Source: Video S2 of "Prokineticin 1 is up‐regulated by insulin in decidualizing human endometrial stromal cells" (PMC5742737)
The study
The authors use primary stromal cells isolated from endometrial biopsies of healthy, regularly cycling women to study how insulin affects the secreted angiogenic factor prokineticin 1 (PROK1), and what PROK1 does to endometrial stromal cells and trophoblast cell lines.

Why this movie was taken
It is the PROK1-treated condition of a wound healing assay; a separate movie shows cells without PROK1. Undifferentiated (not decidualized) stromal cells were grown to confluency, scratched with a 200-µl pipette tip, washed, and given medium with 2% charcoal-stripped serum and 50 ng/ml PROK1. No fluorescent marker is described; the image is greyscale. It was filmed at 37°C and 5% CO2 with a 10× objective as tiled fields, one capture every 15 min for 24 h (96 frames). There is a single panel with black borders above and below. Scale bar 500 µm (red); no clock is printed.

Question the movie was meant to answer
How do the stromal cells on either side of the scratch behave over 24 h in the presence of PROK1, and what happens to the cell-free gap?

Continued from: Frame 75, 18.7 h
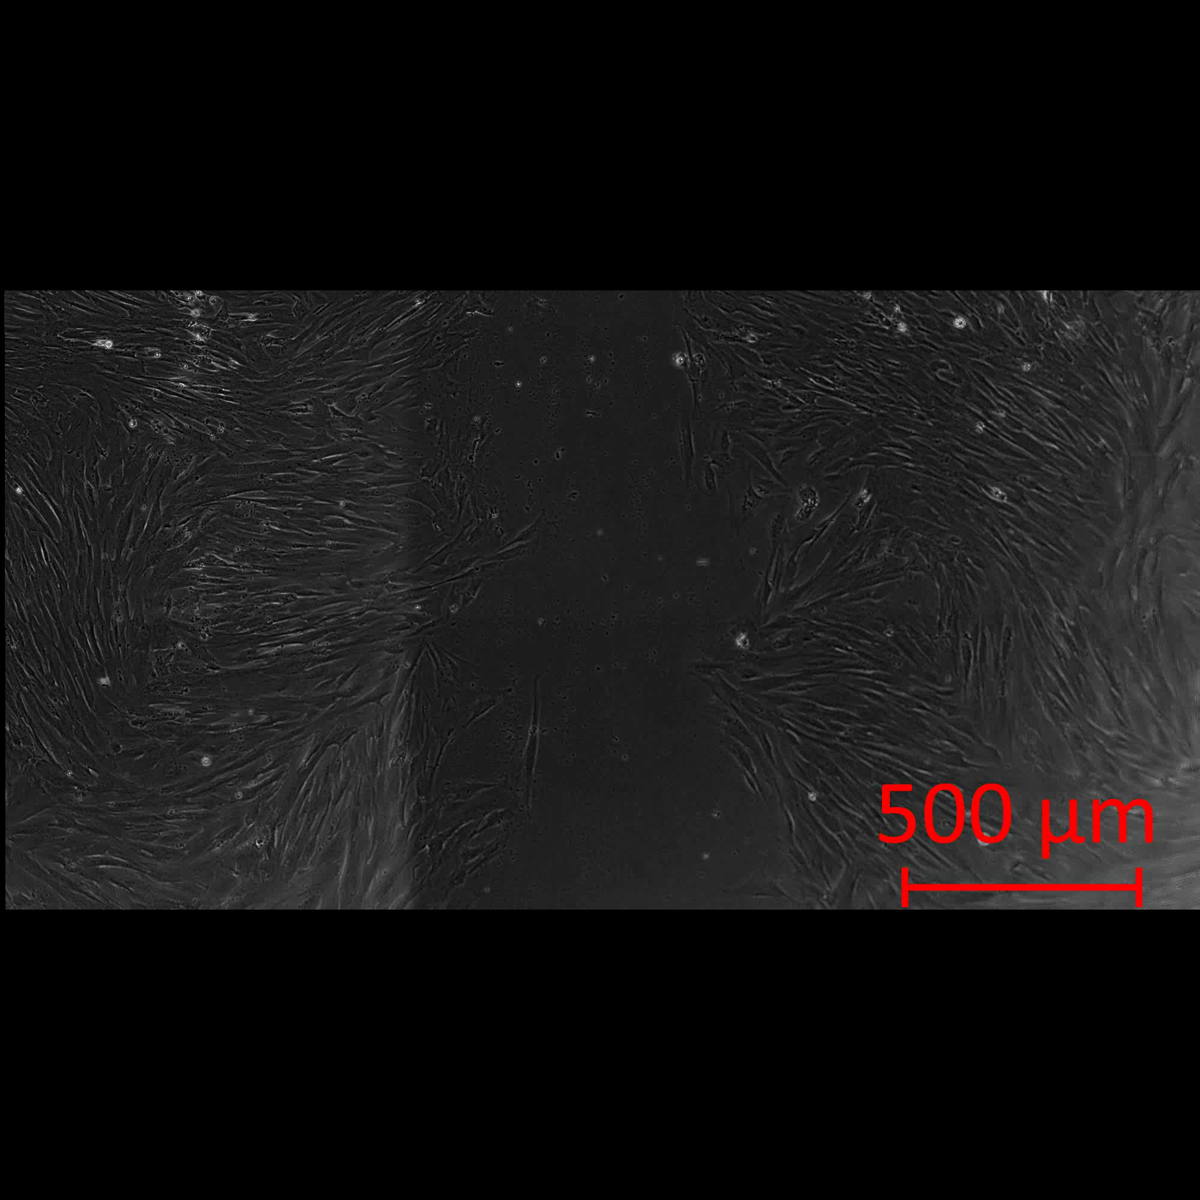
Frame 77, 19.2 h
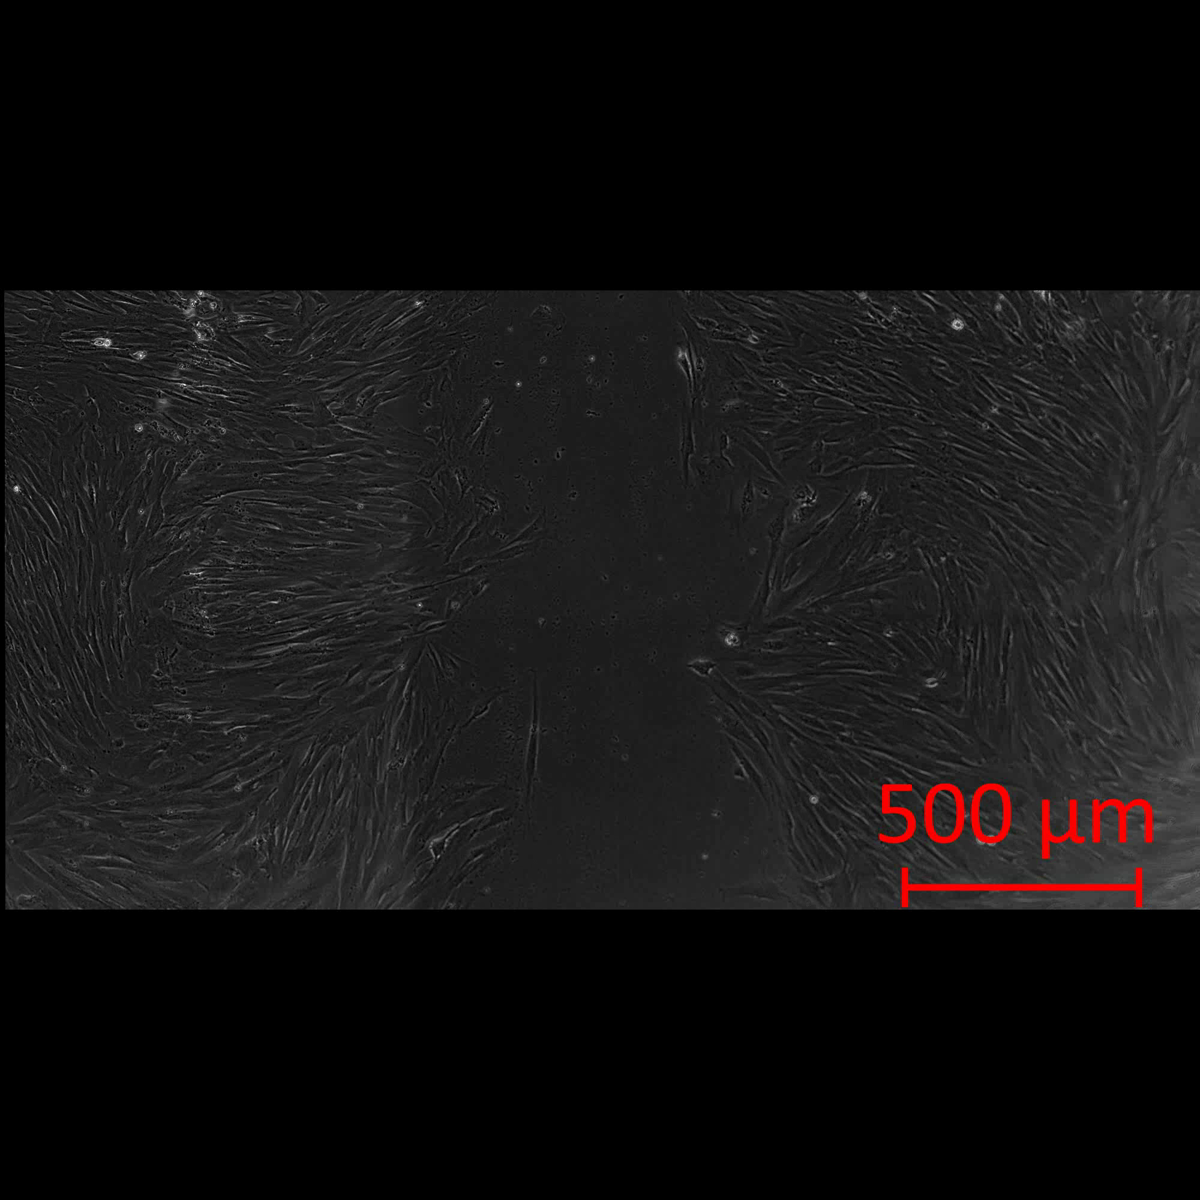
The stromal cells mostly hold their borders over this half hour while several change shape; the lane stays at roughly 400–500 µm above and midway and near 600 µm lower down, since 15–20 µm per hour gives little measurable gain. At the wedge tip, where only thin processes lay before, a compact, bright-rimmed cell body now appears with a short point toward the lane. Its body has probably followed the processes forward, though early rounding is possible. The bright round body behind it shifts about 20 µm the same way, probably carried by cells beneath it.

The cell that gathered into a ball at the upper damaged edge elongates again along the border by 19.2 h, still with the bright body at its upper end and with no daughters. That favours recoil and renewed spreading over division, and detachment is now unlikely. Deep behind that margin, a spindle cell shortens and brightens from 18.9 h; by 19.2 h it is a short lens whose two bright edges resemble lobes, so it may be rounding or only contracting. Higher up, an irregular bright cell loses its outline by 18.9 h, probably re-spreading. Low on the opposite border, a cell becomes broad and bright-rimmed, perhaps retracting. The lone spindle gains nothing sideways.

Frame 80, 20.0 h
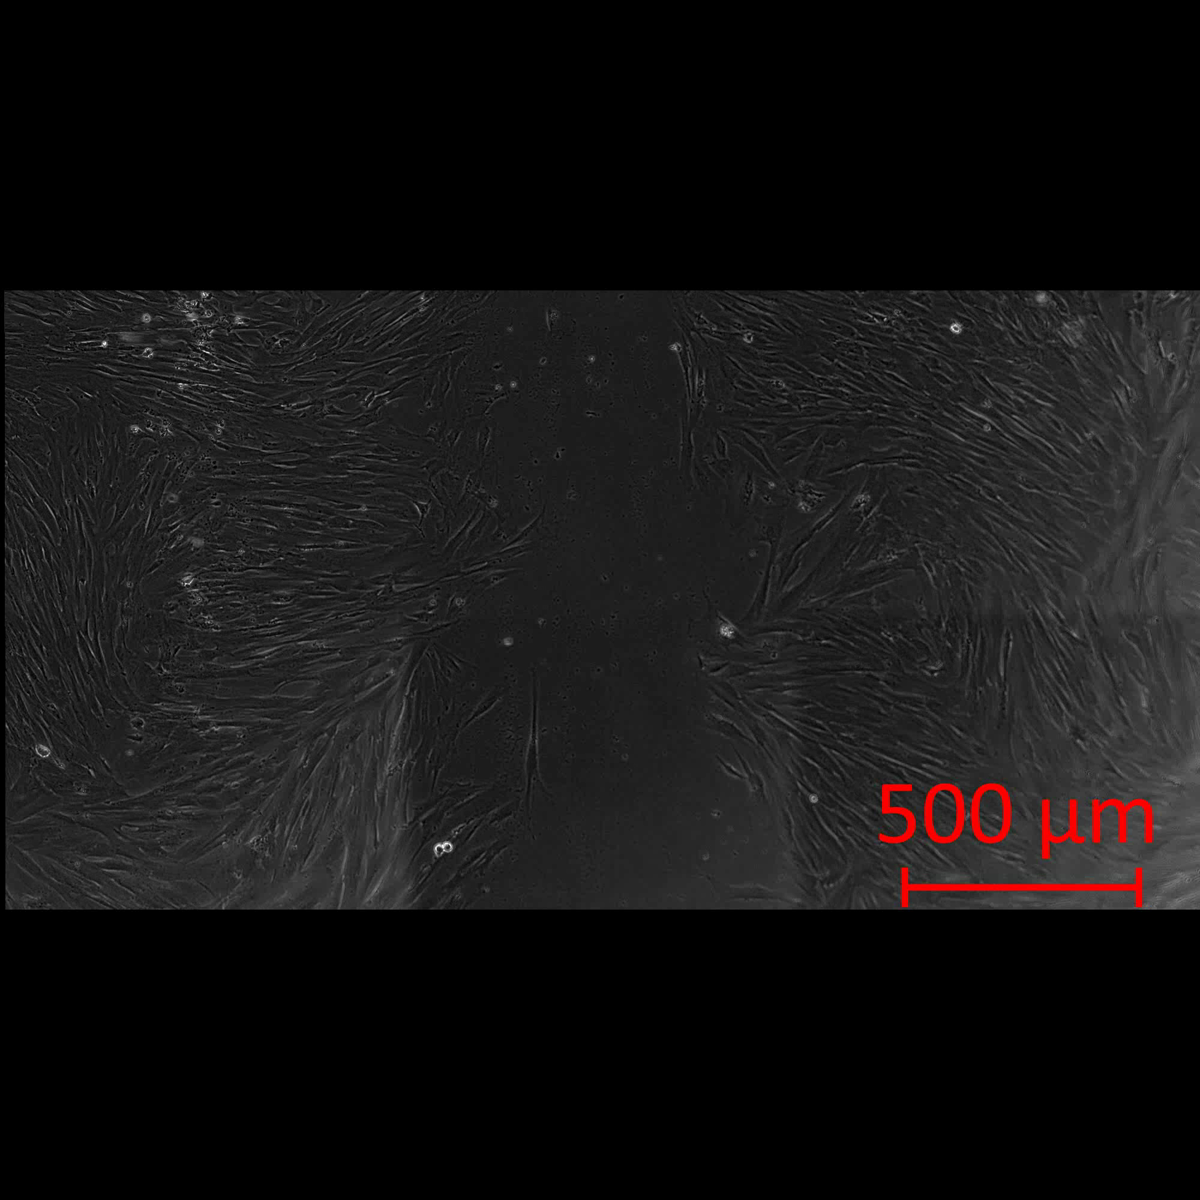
The stromal cells add to their number in this interval rather than closing the gap: the borders gain nothing clearly measurable and the lane stays at roughly 400–500 µm above and midway and about 540–600 µm lower down. Low on the undamaged border, the broad, bright-rimmed cell shrinks to an oval by 19.5 h, a sphere by 19.7 h and two equal, touching spheres by 20.0 h, so what looked like possible retraction was mitotic rounding. Cortical stiffening would round the cell, and an actomyosin ring would then split it quickly; the daughters have not yet re-spread.

At the wedge tip, the compact cell becomes rounder by 19.5 h, irregular with short spikes by 19.7 h and flat by 20.0 h, leaving thin processes. Fast division or brief contraction both fit, as no daughters are resolved, and the tip has not advanced. Deep behind it, the shortened spindle becomes a compact ring at 19.5 h, is irregular by 19.7 h and is re-extending by 20.0 h; it too shows no clear daughters, so contraction and division stay open. The new bright body in the lane is probably loose.

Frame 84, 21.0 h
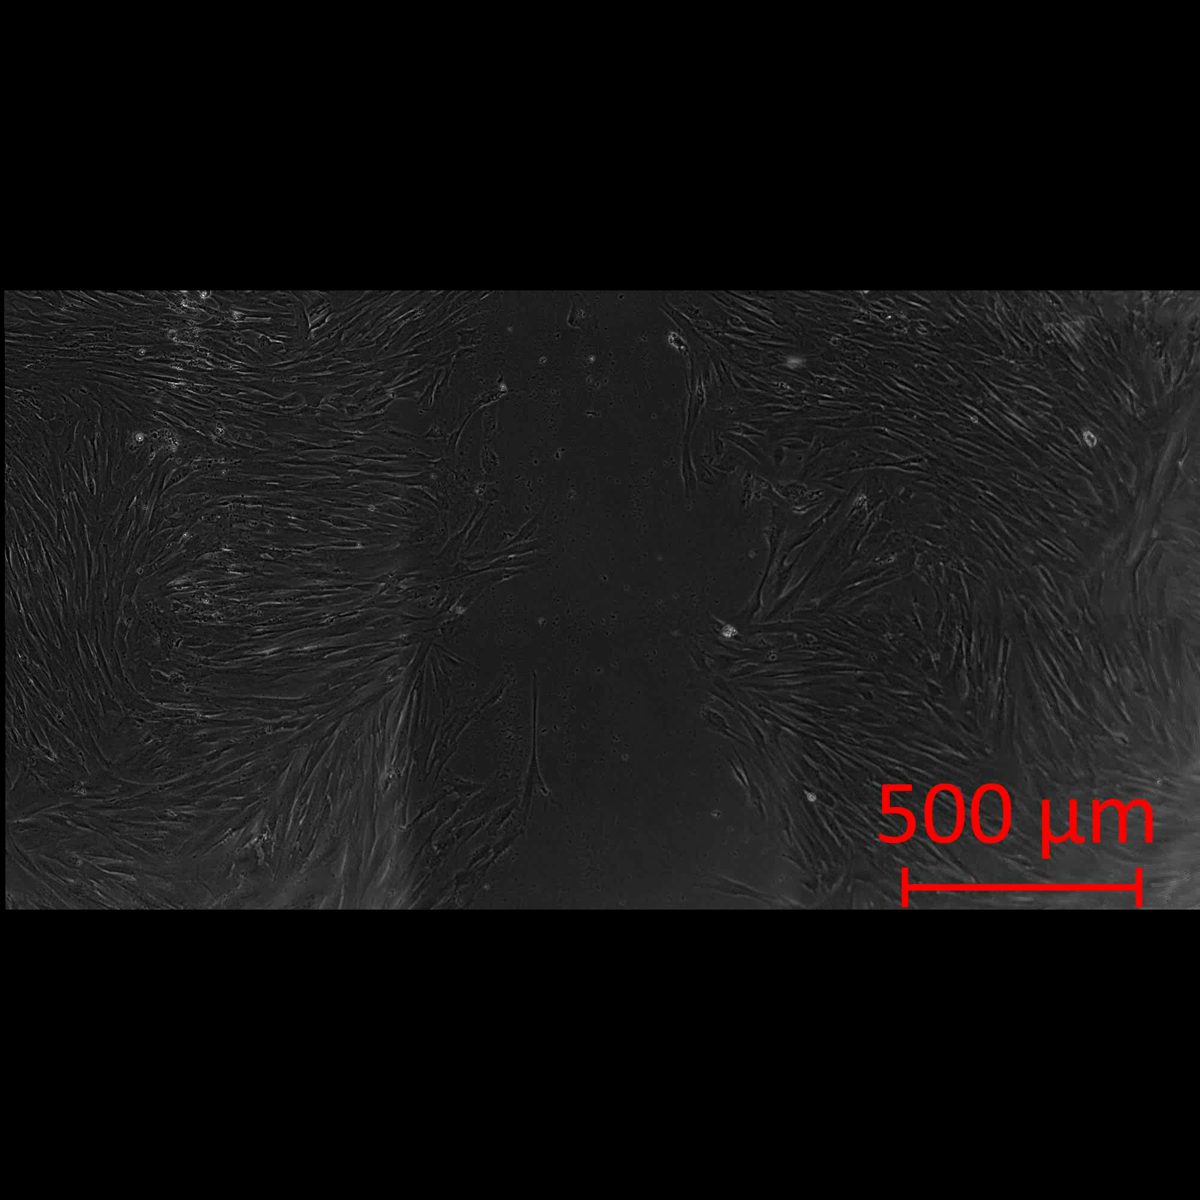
The stromal cells complete a division at the front while the strands make only small gains. Low on the undamaged border, the two touching spheres lengthen and dim by 20.2 h and are flat by 20.5 h, as daughters do when they rebuild adhesions, so mitosis is now well supported. The bright oval deep behind that border also flattens by 20.5 h. Deep on the opposite side, a spindle cell shortens by 20.7 h into a bright-rimmed oval at 21.0 h, probably rounding for mitosis, though no daughters are visible yet.

Near the top of the undamaged border, an edge cell stretches obliquely into the lane to a small bright body. Lower down, the lone spindle's thick body slides tens of micrometres along the lane toward the border cells and forks at its lower end, leaving a long, thin process behind it; one branch now lies against a border cell, so contact could begin to incorporate it into the front. The midway strand and wedge tip hold still, leaving the lane roughly 370–480 µm wide above and midway and 520–570 µm lower down. Opposite, an edge cell lengthens along the border rather than across the gap. The lane's bright body vanishes by 20.2 h, confirming it was loose.

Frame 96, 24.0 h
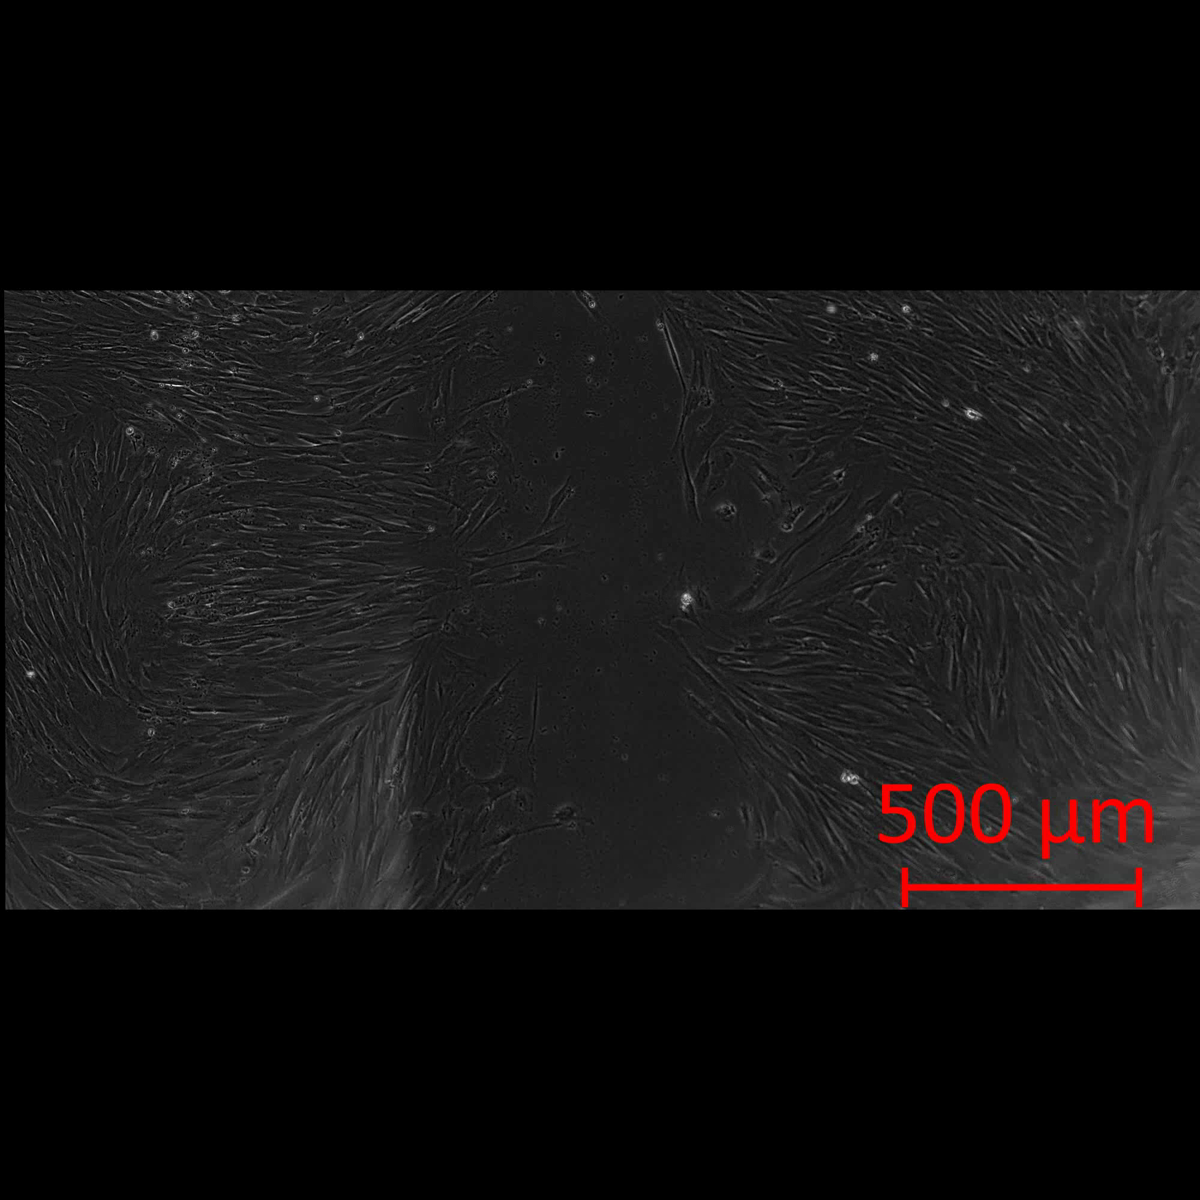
The stromal cells make one of their larger gains of the movie, because strands on both borders advance together. At the damaged margin, the wedge moves roughly 50–80 µm further into the lane. The bright body it carries moves in two steps, before 21.5 h and after 23.0 h, with a pause between; this suggests bursts of protrusion and contraction. Opposite, the midway strand gains about 50–60 µm. Lower down, the lone spindle parts abruptly by 21.2 h: its broad lower portion pulls in beside the border cells and fans into the lane, while a thin strip about 150 µm long stays behind until the end. Rear tension tearing off an adherent process would explain this, though a slender second cell is possible. Border cells beside it then reach further out. Above the wedge, cells have scattered and left a thin patch, as loosely attached mesenchymal cells can.

Division continues. In that patch, a cell is spherical at 22.5–23.0 h, elongated by 23.2–23.5 h and flat by 24.0 h, probably mitosis. Low on that side, a sphere at 23.5 h is two-lobed by 24.0 h. The oval from 21.0 h flattens by 21.5 h without resolved daughters.

At 24 h the lane is roughly 270–540 µm wide, narrowest near the top, and averages about 430 µm, so it is about half closed, mainly by crawling. Whether PROK1 hastened this cannot be read from this movie alone.

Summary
Endometrial stromal cells repair the gap as loosely linked mesenchymal migrants. They probably couple Rac-driven protrusion and integrin adhesion in front to myosin contraction at the rear, with neighbours guiding them by contact. At 0 h a confluent, swirling monolayer borders a lane about 800 µm wide. For about 2.5 h the edges hardly move, probably while cells rebuild adhesions and polarise. Short processes appear by 2.8 h and slow net advance by 7.3 h; by 10.6 h the lane is about 600 µm wide above and nearer 700 µm below. Strands then advance at about 15–20 µm per hour, in bursts, with stalls and sideways movement, to about 450 µm in the upper half at 16.7 h. At 24 h the lane is 270–540 µm wide, averaging about 430 µm. Cells also divide behind and occasionally at the edges: several round up, become two-lobed and flatten. Division adds cells, but visible crawling accounts for most of the closure.

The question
With PROK1, stromal cells on both sides pause, extend processes and crawl into the gap as uneven strands and single cells, while some divide. The gap narrows by roughly half but stays open along its full length. The 0 and 3.0 h frames show the lag, 10.6 h the established migration, 16.7 h the strands approaching each other and 24.0 h the incomplete closure. The movie answers clearly how these cells and the gap behave. It cannot show whether PROK1 caused or hastened this, or how much division contributed. In the companion untreated movie the gap narrows from about 750 µm to roughly 200–280 µm over the same time, at least as much, so this single pair gives no sign of faster closure with PROK1. Wound width and possibly donor differ, so the comparison needs replicate wounds, and a division block to separate proliferation from crawling.

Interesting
First, bundles behind the undamaged edge become more parallel and point toward the gap by 16.7–24 h, while lower border cells lying along the edge lag. Alignment may govern local speed through contact guidance or tension. I am fairly sure of the pattern, not the cause; orientation mapping across replicates, traction microscopy and myosin inhibition would test it.

Second, divisions continue deep in a confluent layer in 2% stripped serum. PROK1, residual growth factors or the wound could sustain them. I am confident that several cells divide, but not of the stimulus; EdU labelling with and without PROK1, a receptor antagonist or a scratch would separate these.

Third, cells at the damaged margin converge into a wedge that stalls and restarts, leaving a thin patch above it by 24 h. Leaders may pull followers faster than neighbours fill in. I am moderately sure of the convergence and unsure of leadership; single-cell tracking and laser ablation of tip cells would test it.

